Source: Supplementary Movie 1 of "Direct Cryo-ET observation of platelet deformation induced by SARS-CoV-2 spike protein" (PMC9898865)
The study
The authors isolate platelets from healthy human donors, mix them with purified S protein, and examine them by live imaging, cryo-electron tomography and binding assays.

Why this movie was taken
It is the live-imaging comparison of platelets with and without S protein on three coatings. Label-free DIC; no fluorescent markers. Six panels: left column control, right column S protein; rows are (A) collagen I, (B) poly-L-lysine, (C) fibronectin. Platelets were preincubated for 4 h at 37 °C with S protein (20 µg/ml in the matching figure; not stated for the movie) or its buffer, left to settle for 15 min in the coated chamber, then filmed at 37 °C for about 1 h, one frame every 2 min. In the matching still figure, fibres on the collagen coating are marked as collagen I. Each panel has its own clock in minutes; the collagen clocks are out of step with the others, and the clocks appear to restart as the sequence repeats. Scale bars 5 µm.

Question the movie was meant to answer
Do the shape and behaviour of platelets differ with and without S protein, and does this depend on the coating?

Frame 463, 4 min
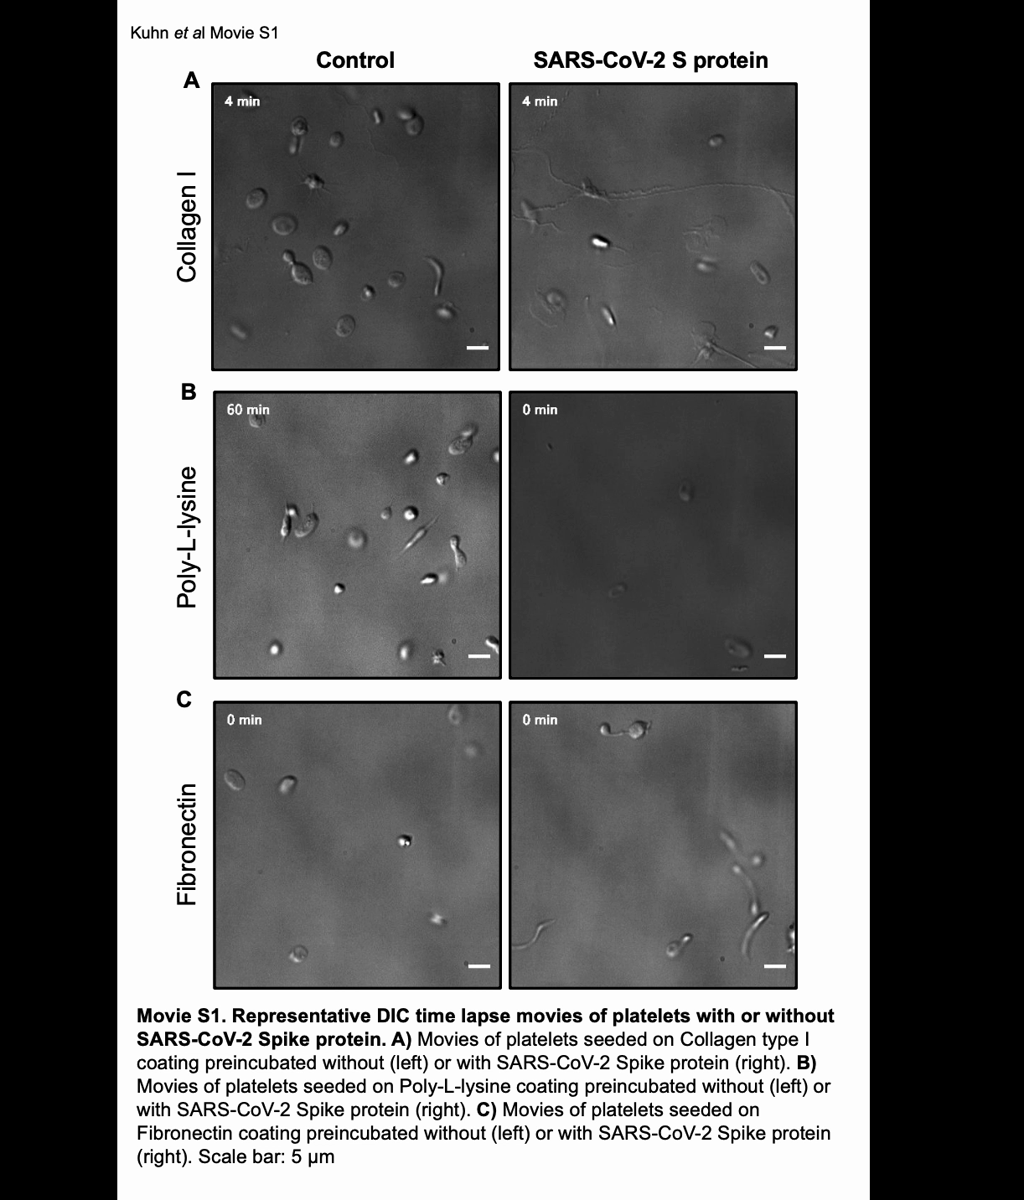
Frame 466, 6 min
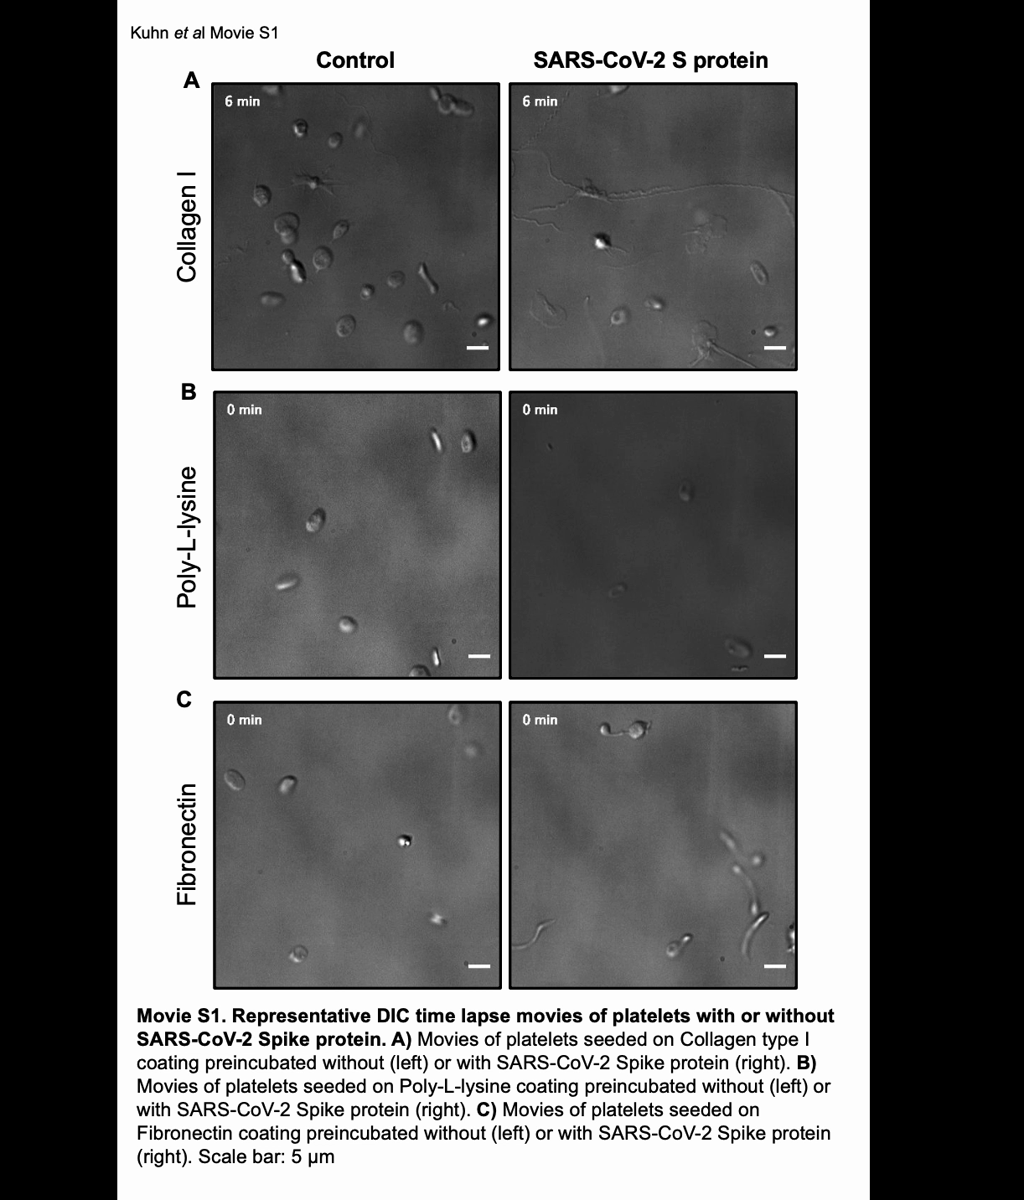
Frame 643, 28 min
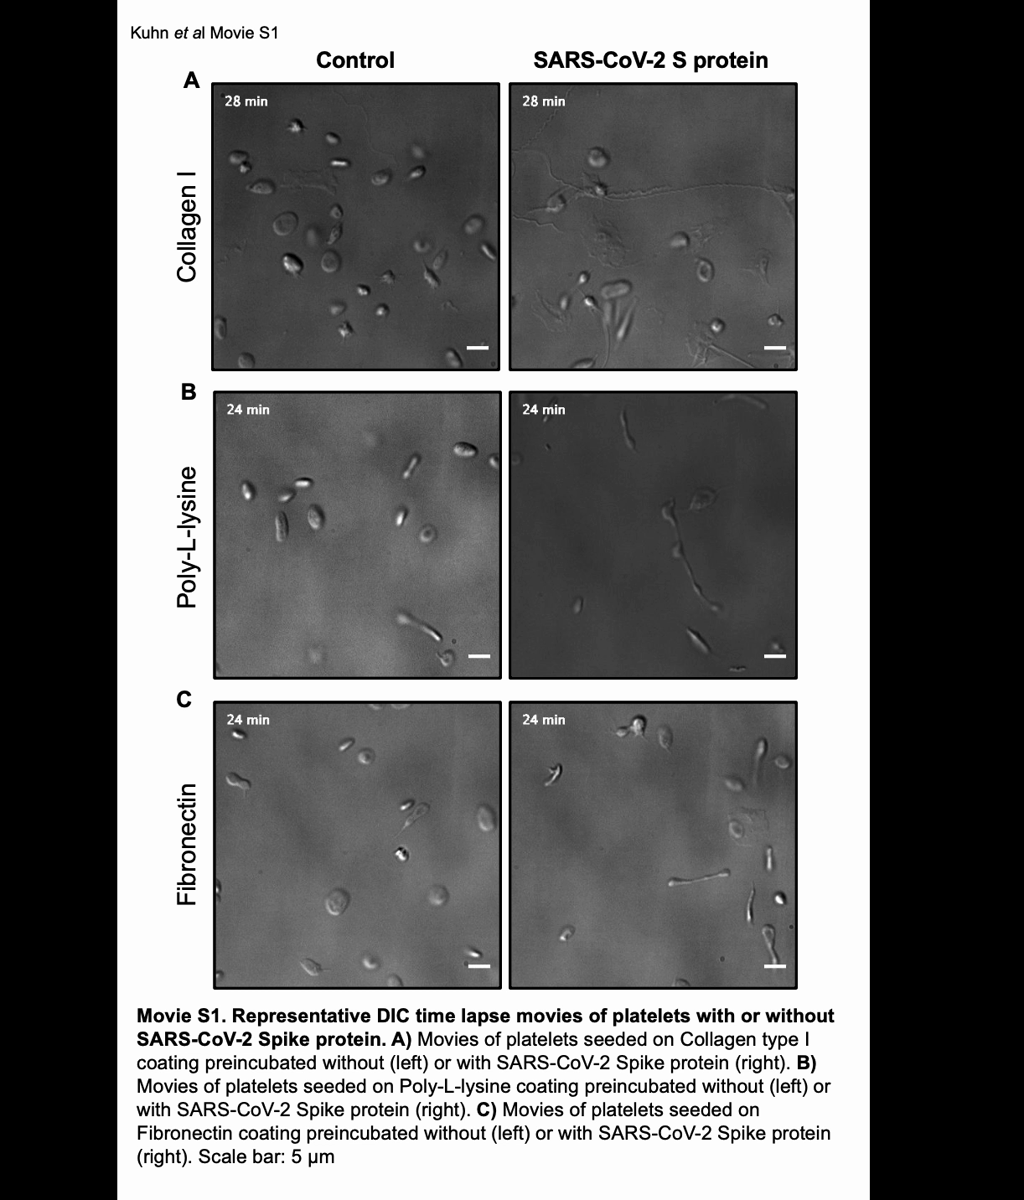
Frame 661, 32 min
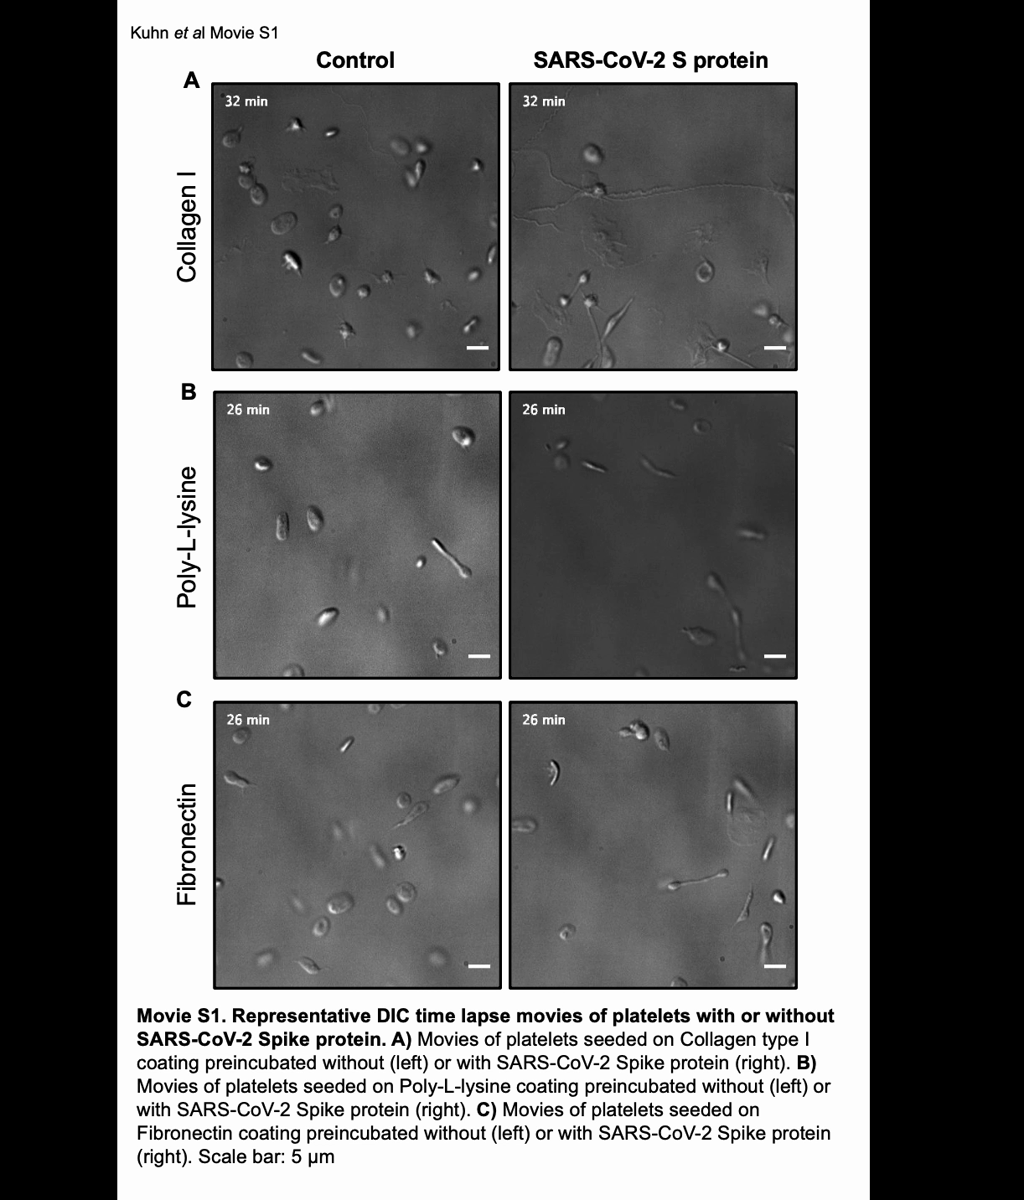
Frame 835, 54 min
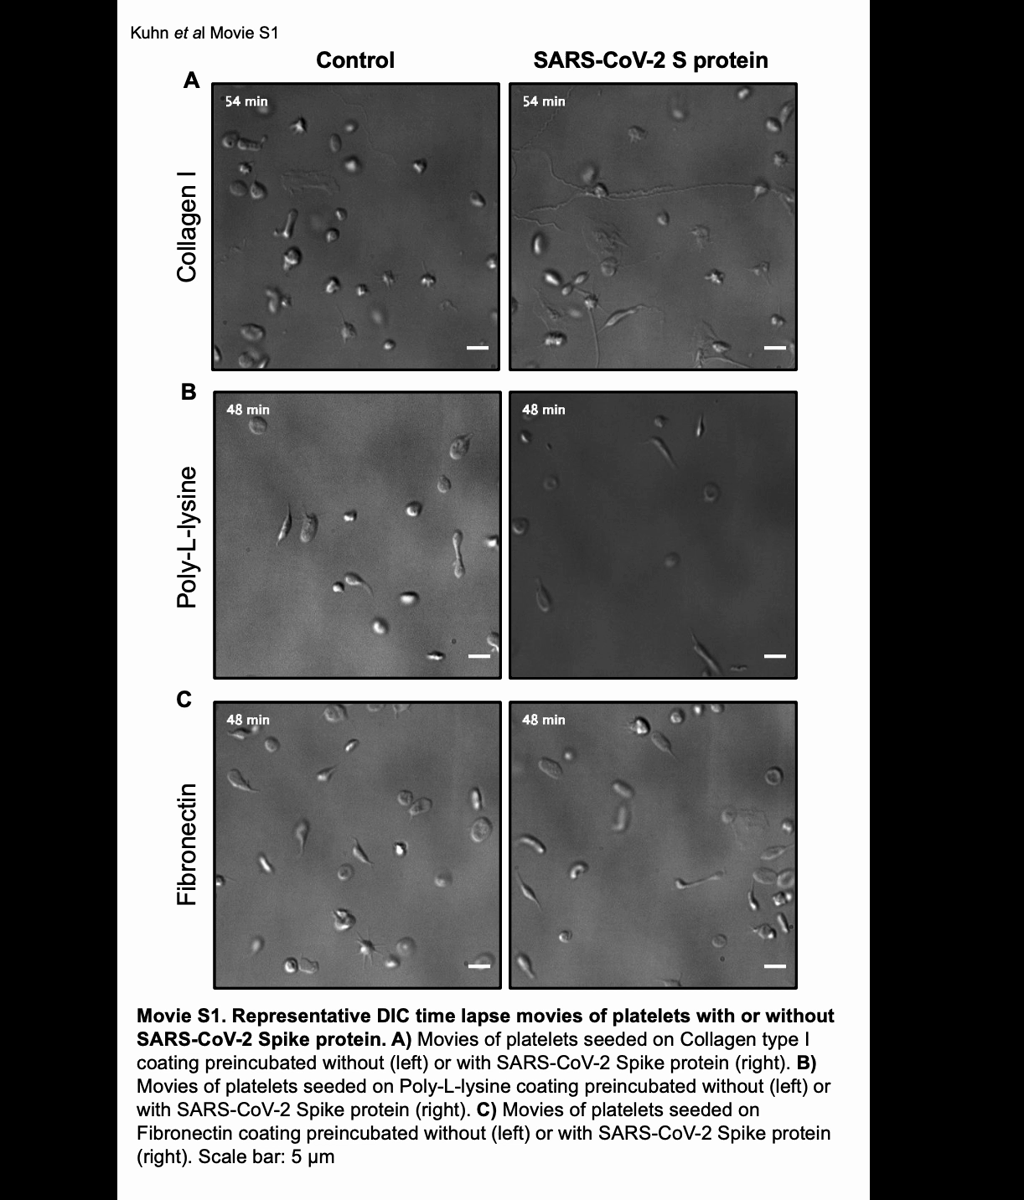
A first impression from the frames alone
Multi-swelling strands several platelets long drift in already formed. Seen: on poly-L-lysine a thin flexible strand with several swellings, about 35 µm long, is absent at 16-18 min, complete at 20-22 min, and keeps the order of its swellings while bending and drifting. A shorter one (about 20-23 µm) crosses the fibronectin field. Known: preplatelets and beads-on-a-string intermediates have swellings joined by microtubule-rich bridges. Inference: one normal platelet has little membrane to reach 35 µm, so this may be a string of platelets, a preplatelet revived or kept from fission by S protein, or platelets joined end to end by S protein. Elongation with S protein is what the study tests; the repeated swellings and length beyond one platelet are the unexplained part.

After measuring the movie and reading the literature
Beaded platelet strands already shown as proplatelets
Two long, beaded strands drift through the spike-protein samples of this film as ready-made objects; they are real, but the paper pictures them, gives lengths up to about 32 µm and calls them proplatelet-like.

What could not be tested comes first. No tubulin or granule label, two-colour mixing or blind multi-donor count exists here, so the strands' identity is inferred from shape and any role of S protein is untested.

Platelets are shed from megakaryocytes as long processes that split into discs, and intermediates can look like beads on a string. The movie holds two strands of this kind, one in each of two of three S panels; none was seen by eye in three control panels. The later frames cited are a loop of the first pass.

On poly-L-lysine the strand is absent at 16-18 min and whole at 20 min. At 20, 22 and 24 min its arc is 33.4, 34.8 and 30.4 µm while its chord goes from 19 to 32 µm, and its swellings keep their order and similar spacing. On fibronectin a 22-24 µm strand with two inner swellings is seen at 8, 14, 16 and 18 min. So they arrive formed, and the movie does not show how they are made.

Some measurements go against a fixed-length object. The poly-L-lysine object traces 20.6 µm at 26 min near the edge, and the fibronectin object 13.5 µm at 12 min. Tilt, defocus, leaving the field, breakage or a change of object would all fit.

My third counter found the first strand in 3 of 3 time points but missed the second in 4 of 4, so absence in controls rests on an unblinded look. In a shuffled gallery, 33 of 155 crops were dumbbells, 11 of them from the poly-L-lysine control and mostly or all one object. The simplest form therefore does not need S protein.

The paper already has the finding. It reports up to 32 µm, reads the shapes as proplatelets and suggests an effect on their division. Supplementary Fig. 1A pictures both strands with their neighbours, and the authors saw such shapes in all spike DIC experiments. Figs 1, 2, 3 and 6 give no strand count. Dumbbell and multibodied proplatelets among washed human platelets are also known, with tubulin, as are beaded preplatelets in mutant mouse blood.

For these two strands a proplatelet-type intermediate is about 75% likely, end-to-end joining about 12%. What remains is the timing detail and a missing control count, after 4 h at 37 °C. Interest is low.

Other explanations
1. Separate platelets joined end to end by S protein, about 12%. For: platelet-sized swellings; neighbouring cells touch the strand at 24 min; no label excludes it. Against: smooth thin bridges and similar bead spacing while bending. Two-colour mixing not done.
2. One mature platelet stretched by S protein, about 8% for the two strands. For: the paper's word 'deformation'. Against: 30-35 µm seems too long for one platelet (inference, membrane not measured) and it arrives formed. More plausible for the 12-14 µm dumbbells, but one of those is in a control.
3. Fibre or debris with platelets attached, about 4%. Against: no collagen coating in these two panels; free, flexible, tapered swellings.
4. Movie artefact, about 1%. Against: three consecutive time points, and printed in the supplement.

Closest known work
Nearest: PMC9898865 (source, opened): both strands pictured, length up to 32 µm, proplatelet reading and an effect of S protein on division proposed. Left as new: only the timing, that the strands drift in already formed and keep bead order over a few frames.
PMC3667798 (opened, passages): dumbbell, figure-8 and multibodied proplatelets among washed mouse and human platelets on VWF under shear, tubulin shown; cites dumbbells forming in washed human platelets kept ex vivo for hours. Differs: shear and VWF, no S protein.
PMC7614665 (opened, passages): beads-on-a-string preplatelets in Crlf3-null mouse blood, rarely seen in control smears. Differs: mouse genetics.
PMC6678703 (opened, passages): tubulin review, background.
PMC10049216, PMC13223238: search listing only, not opened.

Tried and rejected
Three automatic long-object counts did not give a usable S versus control test. Strict threshold: broke the known 33 µm strand, reported nothing over 20 µm in any panel. Loose threshold: swamped by edge shading and compression texture. Moving-object version: found the poly-L-lysine strand in 3 of 3 whole time points, but the fibronectin strand was missed in 4 of 4 measured time points, so its lack of multi-swelling hits in controls carries little weight. Its candidates by panel (control/S) were collagen 23/32, poly-L-lysine 16/26, fibronectin 13/45, mixed with edge cells, spread cells and touching neighbours, so not read as an S effect. The shuffled gallery was only partly blind: clocks, coating fibres and the known strands were recognisable, and I had already seen the panels. Constant length for either strand over its whole passage was dropped. Frames 589-668 as a repeat were rejected (loop). Searches for the human platelet progeny and barbell papers found no open copy.

